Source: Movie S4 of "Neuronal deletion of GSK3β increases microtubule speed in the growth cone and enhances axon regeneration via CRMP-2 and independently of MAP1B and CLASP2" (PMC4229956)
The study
The authors study the kinase GSK3β, which phosphorylates several microtubule-interacting proteins, in axon growth and regeneration. They use injured rats, mice with different levels of GSK3β activity, and cultured dorsal root ganglion (DRG) sensory neurons.

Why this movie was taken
It is an extended recording, made so that microtubule behaviour and axon behaviour could be compared in the same cells. Left panel ("WT"): a naïve (not previously injured) DRG neuron from a wild-type mouse. Right panel ("(+/-)"): one from a mouse heterozygous for a GSK3β knockout. The neurons come from adult mice, were transfected with EB3-GFP and were plated for about 12 h before imaging. EB3-GFP (shown in grey) is a truncated, dimerised EB3 that accumulates at the tips of growing microtubules; moving spots are called comets. Spinning disk confocal, 37°C, one frame every 5 s, 129 frames, 645 s in total. Scale bar 5 µm. No clock is printed.

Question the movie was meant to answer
How do EB3-GFP-labelled microtubule ends and the axon tip behave over about 11 min in each genotype, and do the two differ?

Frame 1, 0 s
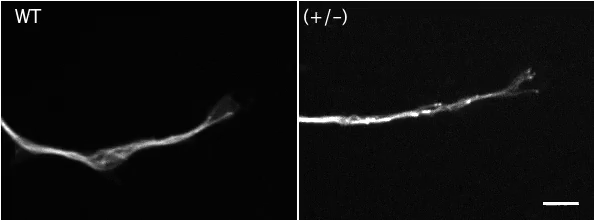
Each panel shows the end of an axon from an adult sensory neuron, regrowing in culture after dissection cut its original axon. Microtubules fill the shaft, mostly with their growing plus ends toward the tip, and serve as both scaffold and transport track. At the growth cone some of them probe the actin-rich periphery, and an advance lasts only if microtubules follow and are stabilised there. EB3 recognises the GTP-like cap of a growing end, so a comet marks polymerisation and fades when growth stops. GSK3β tunes this balance by phosphorylating proteins such as MAP1B, CRMP2, APC and CLASP. The heterozygote, with one gene copy lost, tests whether less kinase changes microtubule growth and, with it, tip advance.

At the start, the wild-type axon carries EB3-GFP as a nearly continuous bundle that splays into strands at a swelling along the shaft and ends in a small fan-shaped growth cone. Diffuse EB3 fills the fan, so unbound protein outlines the cytoplasm there. The smooth shaft suggests lattice-bound or soluble EB3 as well as crowded ends, probably reflecting expression level. In the heterozygous axon, the distal shaft carries discrete bright spots, and its forked tip has small puncta at the ends of its strands, two in the upper prong and one in the lower. They are probably plus ends near the front, but the cell edge is not evident here, and a single frame cannot show which of them are growing.

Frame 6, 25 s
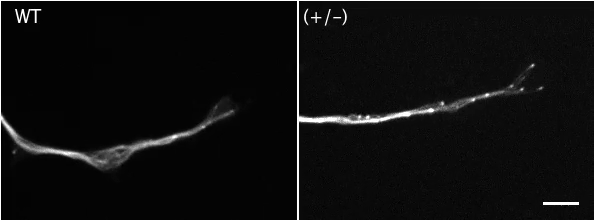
Microtubules are polymerising toward the tip in both neurons, but neither axon has clearly advanced. In the heterozygous axon, two EB3 spots in the distal shaft creep forward from frame to frame at about 3 µm/min. That steady movement makes them growing plus ends, and their direction fits the plus-end-out order expected in an axon. From about 15 s other spots appear at the fork, and one moves into the lower prong. EB3 also concentrates at both prong ends, which shift outward by under 1 µm, while a second strand in the upper prong falls back by about 2 µm from 15 to 25 s, probably by depolymerising. A very faint haze of unbound EB3, evident only when successive frames are combined, fills the space between the prongs and reaches 1–2 µm beyond most ends. Both prongs therefore probably lie inside one growth cone rather than in separate protrusions.

The wild-type axon is not inactive. Distinct spots emerge in its distal shaft, and one EB3 spot climbs along the upper side of the fan at about 4 µm/min until 20 s, then fades, so part of the smooth signal does conceal growing ends, while the tip holds its position. A spot also brightens by 20 s in a faint side protrusion near the proximal bend, perhaps a microtubule entering it. This interval is too short to judge a genotype difference, and the bright wild-type bundle hides comets.

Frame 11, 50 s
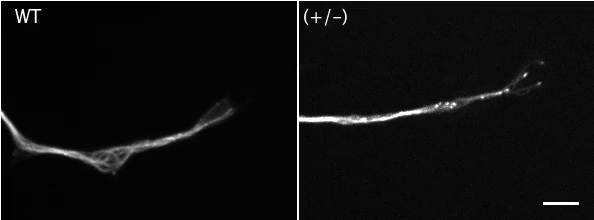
Microtubules in the heterozygous axon now enter both prongs in succession, so the tip is resupplied with growing ends. In the lower prong, the leading EB3 spot moves outward, dims by 35 s and is gone from that reach at 40 s, suggesting that its growth ended in catastrophe. A second spot, near the fork at 25 s, follows at roughly 6 µm/min and ends near the first one's starting position. In the upper prong, the leading end gains just over 1 µm, mostly by 35 s, then weakens as another comet climbs behind it. Repeated entry may let a prong persist when individual microtubules stop, but this is exploration more than clear axon advance.

The wild-type microtubules rearrange without moving the tip. Strands in the shaft swelling separate into curved loops, probably because growing or sliding polymers bend where the bundle is loosely held. Brief spots at its lower edge, at 30 and 50 s, suggest microtubule probing there. The spot beside the proximal bend fades, so any entry there was short-lived.

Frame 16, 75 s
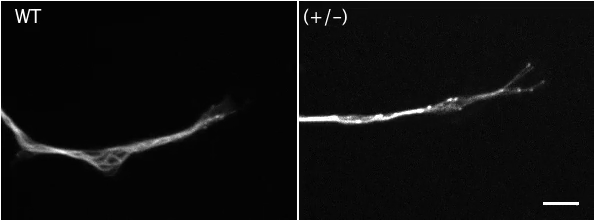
Growing microtubules keep entering both prongs of the heterozygous axon, but the prongs now behave differently. In the upper one, the curved leading strand loses more than 1 µm between 55 and 60 s while the comet behind it keeps climbing and ends near the shortened tip. The faint haze of unbound EB3 still covers the vacated space, so the microtubule probably depolymerised inside a growth cone that stayed put. The lower prong gains about 0.5 µm and holds staggered EB3 spots behind its leading end, so several microtubules probably now share it.

Supply from the shaft continues. Past the dense bundle, one comet runs along the edge of the loosened region at roughly 6 µm/min from 65 to 75 s, while another leaves the bundle more slowly.

In the wild-type growth cone, a comet climbs the fan's upper side until 65 s and is then lost, and the dense strand's bright end draws back by just over 1 µm, leaving only a thin strand at its former reach. The diffuse EB3 that fills the fan retreats by about 0.5 µm around 60 s, so the cell edge draws in slightly rather than advancing. The spot at the swelling's lower edge persists at 55 s, then disappears, consistent with growth stopping there.

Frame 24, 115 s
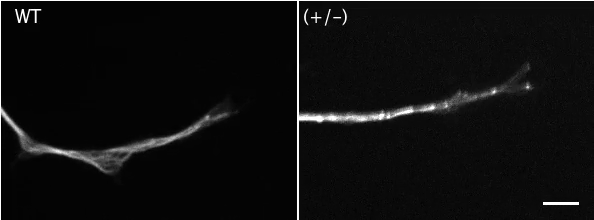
The prongs of the heterozygous axon keep exploring because microtubule loss and new growth nearly cancel. In the lower prong, the leading EB3-labelled end falls back by about 1.3 µm from 75 to 90 s, then holds, with EB3 spots still behind it. Shared occupancy therefore did not protect the farthest reach, and since the faint cytoplasmic haze does not withdraw with it, depolymerisation is likelier than retraction of the cell edge. The upper prong loses strong tip signal by 90 s, but a bright end climbs back nearly to the earlier reach by 110 s, supporting the idea of repeated resupply.

Behind the fork, one comet advances steadily at about 4 µm/min from 90 to 110 s. The region it comes from stays splayed, and an EB3-tipped strand peels away from its upper side by 95 s, so microtubules there are only loosely bundled; the shaft's patchiness at 115 s is probably defocus.

In the wild type, the proximal bend sharpens into a kink by about 90 s, loops in the swelling flatten and its lower corner becomes more pointed, so the bundle is still remodelling, perhaps buckling under compression. Spots stand out in the distal shaft near 110 s, yet the growth cone does not clearly advance.

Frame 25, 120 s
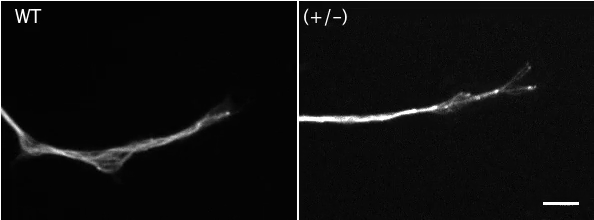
The microtubule array in the heterozygous axon was not broken up: its patchy shaft at 115 s becomes a continuous EB3-labelled bundle within one 5 s frame, too fast and too uniform along the shaft for wholesale disassembly and regrowth. This supports the earlier defocus reading. The splayed strands behind the fork reappear with much the same arrangement, so that region remains loosely bundled.

Farther forward, the comet behind the fork shifts by about 0.4 µm, in line with its earlier rate, so polymerisation probably continues. The lower prong's farthest EB3 spot is back where it lay at 110 s, so its apparent dip at 115 s belongs to the blurred frame rather than to a microtubule shrinking and regrowing. The upper prong holds its reach.

In the wild-type growth cone, a distinct EB3 spot now marks the end of the dense strand, probably a growing end, without clear tip advance.

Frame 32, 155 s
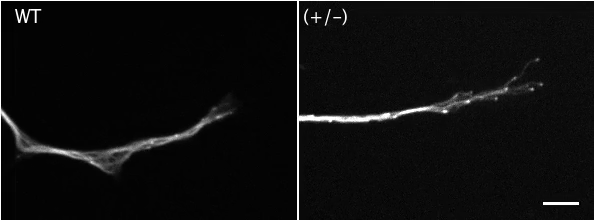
Net microtubule extension now outpaces loss at the heterozygous tip, and the leading EB3-labelled ends gain about 1 µm in the lower prong and 1.5 µm in the upper. In the upper prong, a pair of strands gives way to one thin strand that bends from 145 s, probably a microtubule pushed or growing against resistance. A comet follows it from the fork at about 4 µm/min. The lower prong's bundle splays by 150 s, leaving two ends at different reaches.

Growth also spreads sideways. A new EB3 spot leaves the shaft behind the fork at 140 s, brightens, then nearly stalls, perhaps exploring a small side protrusion. Farther back, two comets cross the loosened region at roughly 6–7 µm/min, so supply continues.

In the wild-type growth cone, a second strand separates from the dense one by 140 s and persists, suggesting that microtubules are spreading into the fan. The leading strand changes little, and the swelling's corner becomes more pointed again.

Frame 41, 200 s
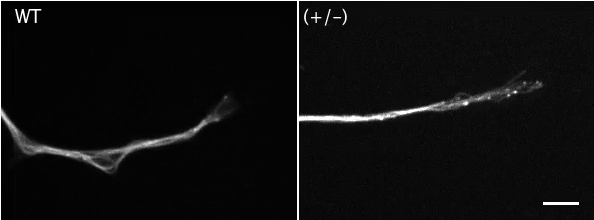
The heterozygous prongs now diverge: the upper prong's farthest microtubule reach collapses while the lower prong is resupplied, so the gains at 155 s were not lasting advance. Between 160 and 170 s, the thin upper strand disappears, leaving a bright EB3 end nearly 3 µm behind its former reach. The faint haze of unbound EB3 still marks the place it vacated, so this was probably catastrophe within an unmoved growth cone. That end regains about 1 µm by 180 s, then dims while its straight strand persists, so growth probably paused without immediate disassembly. The lower prong falls back about 1 µm but recovers by 185 s, and several ends now crowd its tip. Behind the fork, comets advance at roughly 4–6 µm/min, so supply continues. The small side excursion is gone by 170 s.

In the wild-type growth cone, microtubules redistribute between sides of the fan. One strand extends about 2 µm with EB3 at its end while the formerly dense strand retreats by a similar distance, mainly after 185 s. The diffuse EB3 in the fan covers a somewhat broader area as that strand leaves, so the cell edge can spread without a dense strand beneath it, though it gains little forward reach. Strands in the swelling gather along its edges, opening the interior.

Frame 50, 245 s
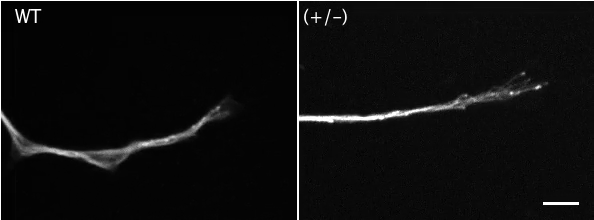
Growing ends reoccupy the heterozygous tip as earlier ones fail, spreading it into several EB3-tipped strands but extending its farthest reach by less than 1 µm. The straight upper strand that seemed paused loses about 1.5 µm between 210 and 220 s. A bright EB3 end is there by 230 s and recovers most of that distance by 245 s, through either rescue or a new microtubule. In the lower prong, what looks like a single comet covers about 2 µm by 220 s (roughly 7 µm/min), then slows to 2–3 µm/min near the front, perhaps against actin or membrane resistance. Behind the fork, a side loop becomes a short, EB3-tipped projection, probably a bent microtubule released or growing sideways.

In the wild-type growth cone, the strand along the fan's upper side withdraws by roughly 2 µm, mainly after 220 s, leaving two shorter strands while the fan holds its place. The reorientation suggested at 200 s therefore did not last. Strands refill the swelling and separate at the proximal bend, while brief bright spots in the shaft suggest continuing polymerisation.

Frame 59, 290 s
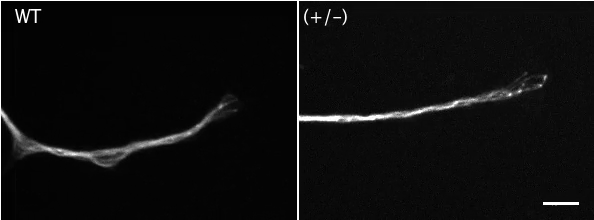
Microtubules regrow to the front of both axons, but neither tip clearly advances, so polymerisation alone is not limiting extension here. In the heterozygote, the upper strand lengthens by about 1.7 µm until 270 s, holds, then loses about 1.5 µm between 280 and 290 s, probably by catastrophe. Its neighbour grows at about 4 µm/min from 250 s to the farthest tip, where its bright EB3 end meets the lower prong's hooked strand. The two outline a closed loop at the edge of the faint cytoplasmic haze without exceeding the reach at 245 s, which suggests that actin or membrane deflects microtubules along the front. A second EB3-tipped excursion, on the opposite side of the shaft from the projection, extends at about 3 µm/min until 270 s, then largely vanishes by 275 s. The long-splayed region behind the fork closes into a nearly compact bundle by 290 s, so the shaft consolidates even though its tip stays put.

The wild-type cone shows similar reoccupation. EB3-tipped strands extend about 2 µm and splay to the fan's edge, so exploration is not unique to the heterozygote. In the swelling, the pointed corner rounds into curved strands, perhaps as tension relaxes.

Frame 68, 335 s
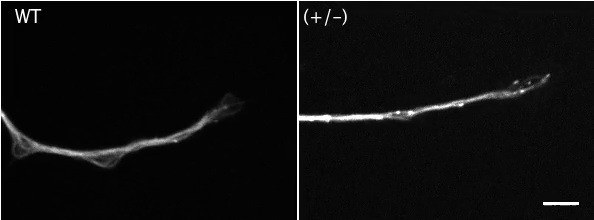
The heterozygous growth cone starts to push its edge forward while its microtubules turn over behind. Until about 300 s the faint haze of unbound EB3 ended near the foremost EB3 ends at the axon's front; from about 310 s it spreads 1–2 µm past them, whereas the farthest end gains only about 0.5 µm. Actin-driven protrusion probably leads here, with microtubules yet to follow. Behind the edge, the upper strand holds until 310 s, then is lost, and by 330 s a bright EB3 end lies about 2.5 µm behind its former reach, consistent with another catastrophe and regrowth.

Far behind the fork, the compact bundle separates by 300 s into a roughly 3 µm lens-shaped opening that persists. Buckling or sliding of locally less crosslinked microtubules is probably responsible, since the flanking bundle stays intact. Bright EB3 spots sit on its upper strand by 330 s, and a comet behind it runs along the shaft edge at roughly 5 µm/min from 300 to 310 s, so supply continues.

In the wild-type cone, the strong strands dim and curved ones occupy the fan, with one faint strand reaching about 1 µm farther. The swelling becomes more pointed again and the proximal bend opens into a loop, but the cone makes no comparable advance.

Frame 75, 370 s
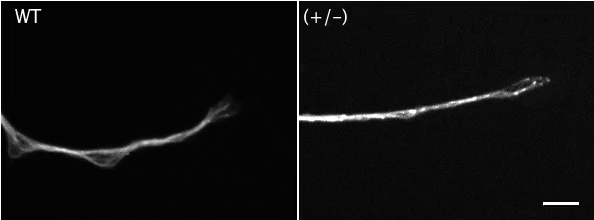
The heterozygous cell edge keeps advancing while microtubules refill the tip without extending it. The faint haze of unbound EB3 reaches about 2 µm beyond the farthest EB3 end by 370 s, so protrusion is running ahead of the array. Within it, the uppermost front strand separates from its neighbour by 350 s and is lost soon after 360 s, while the upper-prong strand that had collapsed regains roughly 2–3 µm by 370 s, at about 4–5 µm/min overall. Several EB3 spots line the lower prong, so it remains shared. Behind the fork, the lens-shaped opening narrows and its compact rear edge moves forward about 1 µm, probably as strands slide or rejoin the bundle. That loosening was therefore reversible.

In the wild-type cone, curved strands join into a closed ring inside the fan from about 340 s, then give way by 370 s to a short, splayed brush, retracting the microtubule reach by up to about 1 µm. At the proximal bend, whose loop persists, an EB3 spot moves about 1 µm back toward the cell body from 350 to 365 s (roughly 4 µm/min). It is probably a microtubule growing the wrong way along the axon, or one turned round by the loop; in other cultured adult DRG neurons about 98% of comets run toward the tip (PMC12876149).

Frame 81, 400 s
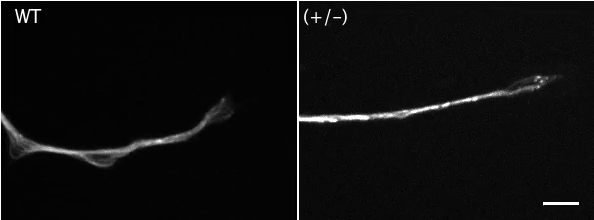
Microtubules in the heterozygous axon now extend clearly past their former front, into cytoplasm that protrusion has already opened. The leading EB3-tipped strand grows steadily at about 4 µm/min from 370 to 395 s, gaining nearly 2 µm, then changes little by 400 s. Its end fades as it advances, so growth may be stopping, although moving out of focus could also dim it. The faint haze of unbound EB3 has moved on too, and its edge lies about 2–3 µm ahead of this strand. The cell edge is therefore leading and the microtubules are following, so far with a single thin strand at the front.

Reinforcement may be coming. In the lower prong, a bright comet covers nearly 3 µm by 395 s (roughly 6–7 µm/min), and by 400 s several EB3 spots cluster about 2–3 µm behind the leader. The lens-shaped opening narrows further, while EB3 signal streaks forward from it, probably several comets too crowded to separate.

In the wild-type cone, the splayed brush gathers into strands along the fan's sides, with an EB3 spot at the upper end by 400 s, but the diffuse edge of the fan draws in slightly rather than advancing. The swelling's lower corner becomes blunter.

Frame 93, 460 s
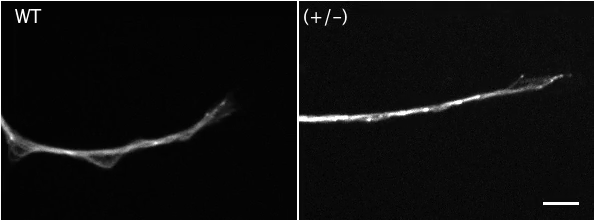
Microtubules in the heterozygous axon lose their new lead, rebuild it and go farther, now with support behind. The thin leading strand drops back by about 1 µm by 410 s, so its fading at 400 s probably did mark stalling before catastrophe. A front EB3 spot then advances, fastest between 430 and 440 s, and ends just over 1 µm beyond the 400 s reach. In the lower prong, a bright comet moves forward at about 5 µm/min from 430 s, and by 460 s a continuous strand lies close behind the leader. The faint haze of unbound EB3 stops advancing at about 420 s and holds its edge, so microtubules are now filling an already protruded cone. An EB3-tipped strand also projects sideways near the fork from 445 s, so exploration continues. The original lens-shaped opening closes, while a smaller one appears about 5 µm farther forward from 415 s.

In the wild-type cone, the lower strand extends by under 1 µm until 450 s, then dims as EB3 spots strengthen along the upper side. At the proximal bend, another EB3 spot creeps back toward the cell body at about 2 µm/min until 430 s, so a few microtubules there probably point the wrong way. Bright spots between bend and swelling from 440 s are probably comets, but the tip does not clearly advance.

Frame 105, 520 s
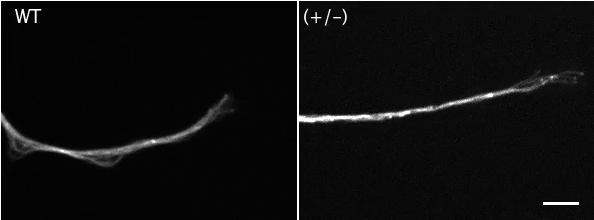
Microtubules in the heterozygous axon extend the front again, and this time several reach it together. The lead slips back by about 1 µm until 480 s. EB3-tipped strands then regrow at roughly 4 µm/min, ending about 1.7 µm beyond the 460 s reach and splaying into a small brush with bright EB3 spots about 4 µm behind. Their ends come within roughly 0.5 µm of the edge of the faint cytoplasmic haze, which has not moved. The array has therefore caught up with the cell edge and no longer rests on one microtubule there. The sideways strand near the fork also lengthens by over 2 µm, bending toward the front, and loses its bright EB3 end by 520 s, so its growth has probably stopped. Farther back, a comet on the shaft's lower edge creeps forward at about 3 µm/min.

In the wild-type cone, microtubules gather into two strands along the fan's sides; the upper regrows from 490 s, but ends only about 1 µm farther than at 460 s. Between bend and swelling, one EB3 spot advances slowly until 480 s and another lies behind it by 490 s, supporting successive comets. Supply therefore continues without comparable extension.

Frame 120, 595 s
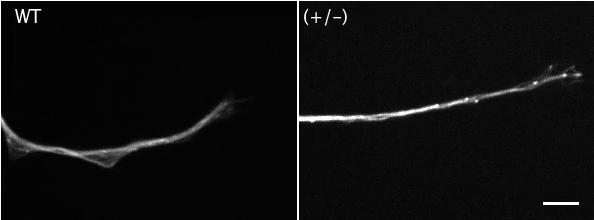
Microtubules at the heterozygous tip lose part of their lead and rebuild it, this time with more polymer behind it. The front falls back by about 2 µm by 560 s while the faint cytoplasmic haze keeps its edge, and EB3-tipped strands then regrow almost to the 520 s reach. A strong strand now continues nearly to the front, with bright EB3 ends about 2 µm farther forward than the cluster seen at 520 s. Losing microtubules at the front did not pull the cell edge back, and the consolidating bundle makes the gain likelier to last. The side strand regains a bright EB3 end by 530 s, so its growth was paused or replaced rather than finished. By 570 s two EB3 ends occupy that side, broadening the splay.

The wild-type cone is also probing farther. A thin protrusion filled with faint diffuse EB3 appears about 2 µm ahead of the dense strands by 555 s, and from 570 s an EB3-tipped microtubule grows into it at about 3–4 µm/min, nearing its end by 595 s. Growing ends can therefore follow protrusion in this neuron too, but here along one narrow process. The swelling and proximal bend keep their shapes, and small EB3 spots appear in the bend's loop at 595 s, perhaps new growing ends.

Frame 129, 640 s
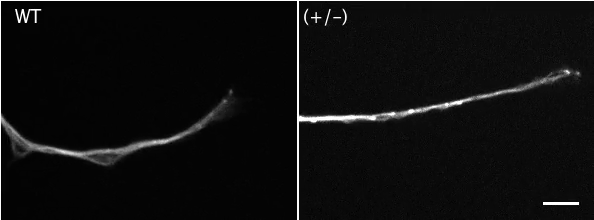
Microtubules in the heterozygous axon keep turning over at their forward position, ending within about 0.5 µm of the 595 s reach. The splay on the upper side shrinks after 605 s, and EB3-tipped strands probe the opposite side from 610 s, fading and regrowing before they are gone at 640 s. Strands just behind the front then outline a narrow loop, either deflected or simply crossing. Behind it, a comet advances about 3 µm from 600 to 640 s (roughly 4–5 µm/min). A lens-shaped opening is distinct in the shaft by 610 s, but 2–3 µm behind the one seen at 335 s, so bundling loosens at several places rather than at one fixed weak point.

In the wild-type cone, an EB3-tipped strand grows along the upper side at about 3 µm/min, while the microtubule in the thin protrusion withdraws and the protrusion fades, cancelling its roughly 2 µm gain. The proximal bend opens into a triangular loop.

Over the recording, only the heterozygous array gains several micrometres, and it does so by filling a growth cone whose faint edge had moved forward first. Both neurons show growing ends, so protrusion, retention and reinforcement may matter more than polymerisation, but one cell per genotype cannot establish a GSK3β effect.

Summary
A growth cone gains ground lastingly when its edge protrudes and microtubules then grow in, are retained and are bundled behind it. Both neurons are polymerising throughout.

In the heterozygote, EB3-tipped ends fill a forked array from the start. Until about 300 s, comets of roughly 3–7 µm/min repeatedly resupply strands that collapse, as at 165, 215 and 285 s, while the faint haze of unbound EB3 that reveals the cytoplasm keeps its edge. From about 310 to 420 s this edge moves 4–5 µm forward, leading the EB3 ends by up to about 3 µm. The array follows from 370 s in steps, each partly lost and rebuilt. Several ends reach the edge together by 520 s, and a stronger strand fills in behind by 595 s. At 640 s the former fork region is a compact bundle and the farthest end lies about 6 µm beyond its starting reach.

In the wild type, diffuse EB3 outlines the fan, whose edge draws in and spreads again by about 1 µm without net advance. Strands shift between its sides (200 s), withdraw (245 s), refill (290 s) and briefly enter a thin protrusion about 2 µm ahead (570–620 s), which is then lost. The shaft swelling and proximal bend keep remodelling.

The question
The movie answers this partly. The tips differ clearly: the heterozygous array gains about 6 µm (roughly 0.6 µm/min), and its growth cone edge moves 4–5 µm, mostly in one bout, while the wild-type cone makes no net advance (compare 0, 400 and 640 s). In the heterozygote, protrusion comes first (320–400 s) and growing ends fill it afterwards (400–595 s). In the wild type, growing ends also enter the fan (290 and 640 s) and one narrow protrusion (595 s), but their gains are lost.

Comet speed and number cannot be compared fairly, because bright, nearly continuous EB3 hides most wild-type comets; the few that can be followed in its distal shaft move at about 2–4 µm/min. A few wild-type spots at the bend travel back toward the cell body (350–365 and 405–430 s). The heterozygous edge is known only from a haze barely above background, so its position is approximate. With one cell per genotype, a GSK3β effect is not established.

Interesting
1. The heterozygous edge advances before the microtubules, then stands still while they catch up (310–595 s). This resembles protrusion followed by filling and consolidation, so actin protrusion and microtubule retention, rather than polymerisation, may limit extension. I am moderately sure. Imaging EB3 with a membrane marker, labelled actin and tubulin in many cells, and blocking each polymer in turn, would test this.

2. The wild-type swelling and bend repeatedly open into loops and pointed corners (90, 200, 300 and 640 s), and smaller openings come and go at several places along the heterozygous shaft (335, 460 and 610 s). Local loss of crosslinking, compression or adhesion could loosen the bundle. The backward-moving spots at the wild-type bend may be microtubules turned round there. The remodelling is clear, but its cause is a guess. Photoactivated tubulin would separate sliding from new growth, and actin and adhesion markers or myosin II inhibition would test force.

3. Microtubules curve into closed loops at the tip in both neurons (heterozygote 290 s, wild type 340–365 s), so looping is not specific to the heterozygote. At 290 s the loop lies at the edge of the cytoplasmic haze, which suggests deflection by actin or membrane. I have moderate to low confidence, since crossing strands could look alike. Two-colour actin imaging and mild actin depolymerisation would test it.

